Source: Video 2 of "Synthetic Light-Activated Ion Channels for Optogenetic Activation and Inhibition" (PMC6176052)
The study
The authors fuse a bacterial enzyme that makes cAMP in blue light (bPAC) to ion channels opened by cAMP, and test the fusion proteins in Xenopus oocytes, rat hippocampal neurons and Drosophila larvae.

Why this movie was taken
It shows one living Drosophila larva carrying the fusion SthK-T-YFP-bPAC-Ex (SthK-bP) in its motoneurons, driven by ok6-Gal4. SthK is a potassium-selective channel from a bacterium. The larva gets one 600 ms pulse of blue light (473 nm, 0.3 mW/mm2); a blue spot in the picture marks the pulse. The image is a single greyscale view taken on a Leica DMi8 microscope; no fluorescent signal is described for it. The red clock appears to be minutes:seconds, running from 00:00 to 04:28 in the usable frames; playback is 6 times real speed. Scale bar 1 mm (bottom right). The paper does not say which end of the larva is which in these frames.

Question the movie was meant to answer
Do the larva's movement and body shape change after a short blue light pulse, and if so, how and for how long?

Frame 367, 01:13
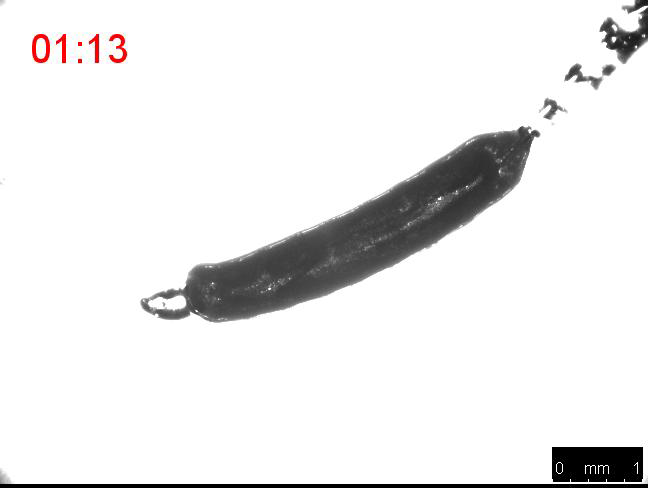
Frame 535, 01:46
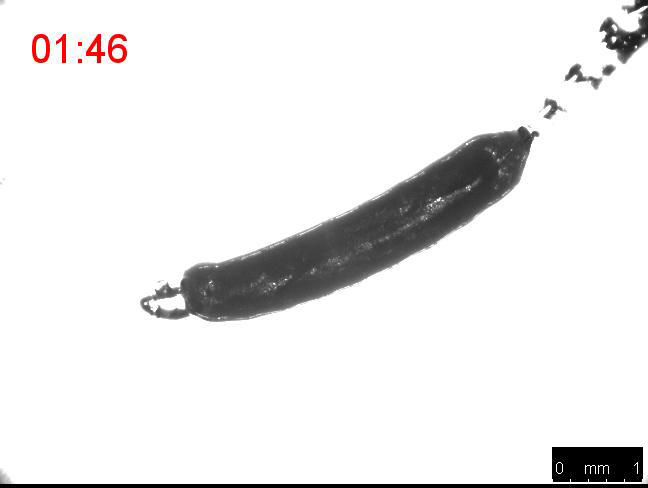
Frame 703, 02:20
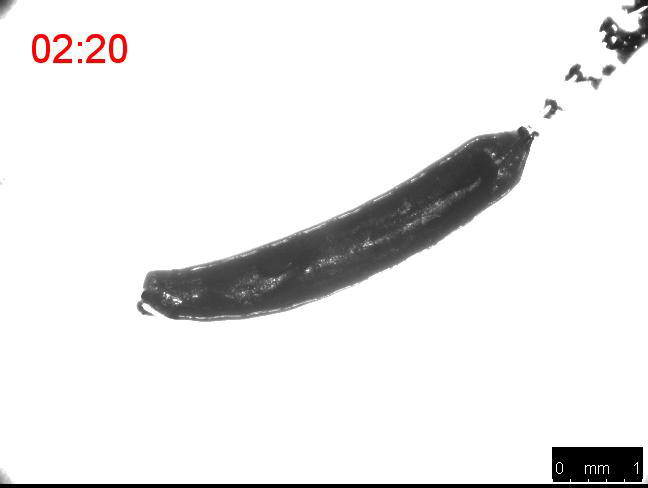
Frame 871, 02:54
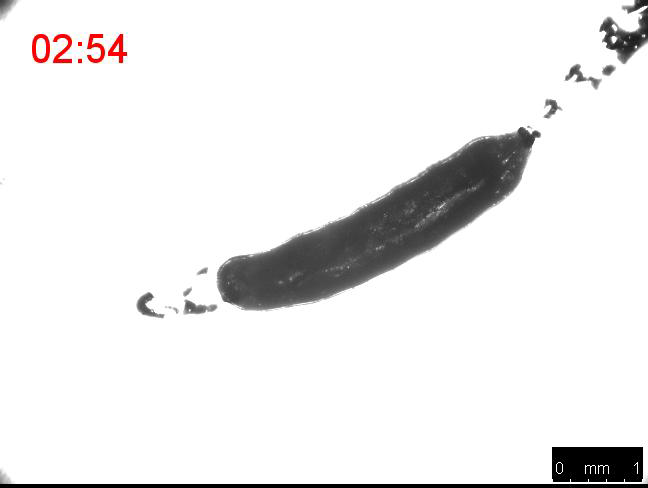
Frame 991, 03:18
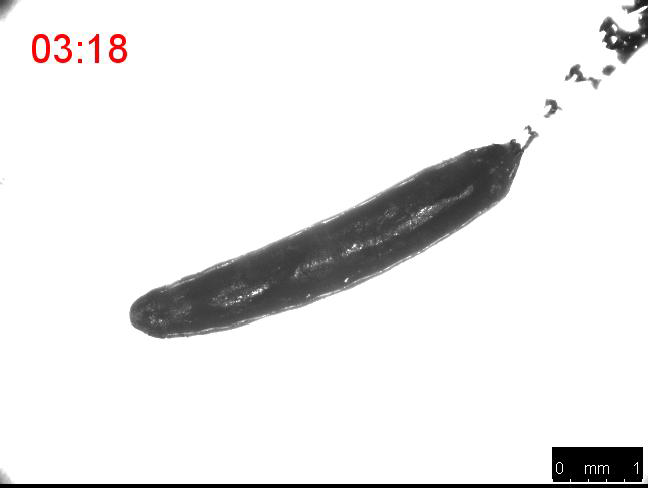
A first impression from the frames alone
Head rhythm recovers non-monotonically: fast burst, slowdown, then speeding up. Seen: withdrawals come about 3–7 s apart up to 01:30, then about 9–12 s apart until 03:17, then 6 s and 4 s apart. Steadily falling cAMP with closing SthK channels predicts a one-way increase. Inference: the early burst may be a different behaviour, such as a struggle or feeding-like response from upstream circuits whose commands do not move the body. A second process, such as PKA signalling in motoneurons or adaptation of the central rhythm, could also overlap the potassium current.

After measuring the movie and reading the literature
Recovering larva's head: quick tugs, then slow ones
As one light-paralysed fly larva recovered, its head made six quick pulls a few seconds apart, then ten slower-paced ones, before crawling returned; the lull is real in this animal, but other larvae could not be tested and the cause is unknown.

What is missing comes first: the rhythm was measured in 1 larva, no control larva was filmed singly for it, and the movie carries no cAMP, voltage or calcium signal. The pattern can be judged; its cause cannot.

A Drosophila larva whose motoneurons carry a light-triggered potassium channel goes limp after one blue pulse. The first reader saw its head withdraw often, then seldom, then often. That sequence is real. Six withdrawals fall between 68 and 90 s, 3-7 s apart; ten follow between 102 and 197 s, nine of the ten intervals 9-13 s; then spacing shortens. Noise is about 1 px against events of 20-90 px. Allowing for a freely chosen change point, p=0.003. Head-tip speed falls from 18 to 10.5 px/s at 92 s, with a confidence interval clear of zero. Against it, simple event counts give only p=0.10, and head-region image change recovers by 137-197 s.

Three corrections matter. Small retractions precede the still period at about 48-60 s, so the burst is not the first movement. From 137 s the six events are longer and bend sideways. The last speeding up overlaps with tail steps from about 199 s, so it is partly crawling.

I first thought a switch from short pulls to long sweeps explained the slowdown. It does not explain its onset: the four events at 102-128 s match the early six in duration and axis. That same likeness speaks against the reader's idea of a different early behaviour, though with few events.

The best remaining account is gradual, head-end-first recovery, seen as front-dominated movement in 16 of 16 events, with the early run as one irregular bout. I give it about 45%. A transient rebound is the chief rival at about 25%: bPAC-SthK zebrafish show raised coiling on recovery, and halorhodopsin larvae contract when light ends, but timing and body region differ. PKA signalling and central adaptation are untested.

The passages read do not mention head movement, and the larval figures plot only shape, cAMP, velocity and length. In Video 4, sampled too slowly for the rhythm, length changes rise over minutes in most larvae; 1 of 8 rises and then falls by more than half.

Verdict: a confirmed pattern in one animal, cause unknown, probably ordinary; repeat single-larva films with membrane-bPAC controls would settle it.

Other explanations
1. Post-inhibitory rebound or another transient over-active phase as silencing lifts. For: the drop in tip speed and interval; bPAC-SthK zebrafish coil at about 6 instead of 3-4 per 5 s on recovery, called compatible with rebound (PMC6218482); NpHR in larval motoneurons incl. OK6-Gal4 gives a rebound contraction (PMC3247229). Against: NpHR rebound is immediate and whole-body; here only the front moves, from about 62 s after the pulse, and inhibition ends slowly. No pre-pulse head-only rate exists to show a true overshoot. About 25%.
2. Change of act alone (brief pulls to long sweeps) makes the rate fall. Against: the four events at 102-128 s have the same duration and axis as the early six (p=0.82, 0.91, tiny n). Explains only the later stage. About 12%.
3. cAMP/PKA in motoneurons, or adaptation of the central rhythm (the reader's second process). For: CD8-bP larvae slow and shorten in light without the channel (Figs 7G, 9G). Untested in this movie. About 10%.
4. Early burst as a different, feeding- or struggle-like behaviour (the reader's first idea). Against: early and 102-128 s events look alike; mouthparts not resolved. About 5%.
5. Tracking artefact. Against: frames show the withdrawals, and the fluid edge is excluded by the mask. Events under 0.6 s may be missed in all phases. About 3%.

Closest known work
Nearest: PMC6218482 (opened), bPAC-SthK in zebrafish motor neurons. Same: tool family, cell type, transiently raised motor event rate during recovery. Differs: whole-body coils in embryos, above the pre-light rate, about 20 s after light, in a population. Left as new: a delayed, head-end-only fast run followed by a lull in a fly larva, seen once.
PMC3247229 (opened): NpHR in Drosophila larval motoneurons, incl. OK6-Gal4. Same animal and driver, reversible relaxation. Differs: immediate whole-body rebound contraction, then crawling.
PMC4637366 and PMC9018013 (opened): isolated larval CNS makes anterior, left-right asymmetric activity (fictive head sweeps), also from brain plus thorax alone. Differs: no silencing or recovery.
PMC4529123 (search result only): feeding motor patterns incl. head tilting.

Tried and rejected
My first reading, that head movement does not drop and a change of act explains the slowdown, was tested and failed: tip speed falls at 92 s and the 102-128 s events match the early ones. Contraction reach from axial optical flow: noisy, trend not significant (rho 0.23, p=0.39). Amplitude as predictor of interval: not significant. Area loss early v late: 5.9% v 8.8%, p=0.26. Video 4 motion energy: dominated by compression noise; length works but is too slowly sampled. First Video 4 script ran out of memory. Video 1 tail trace stuck on the frame border.

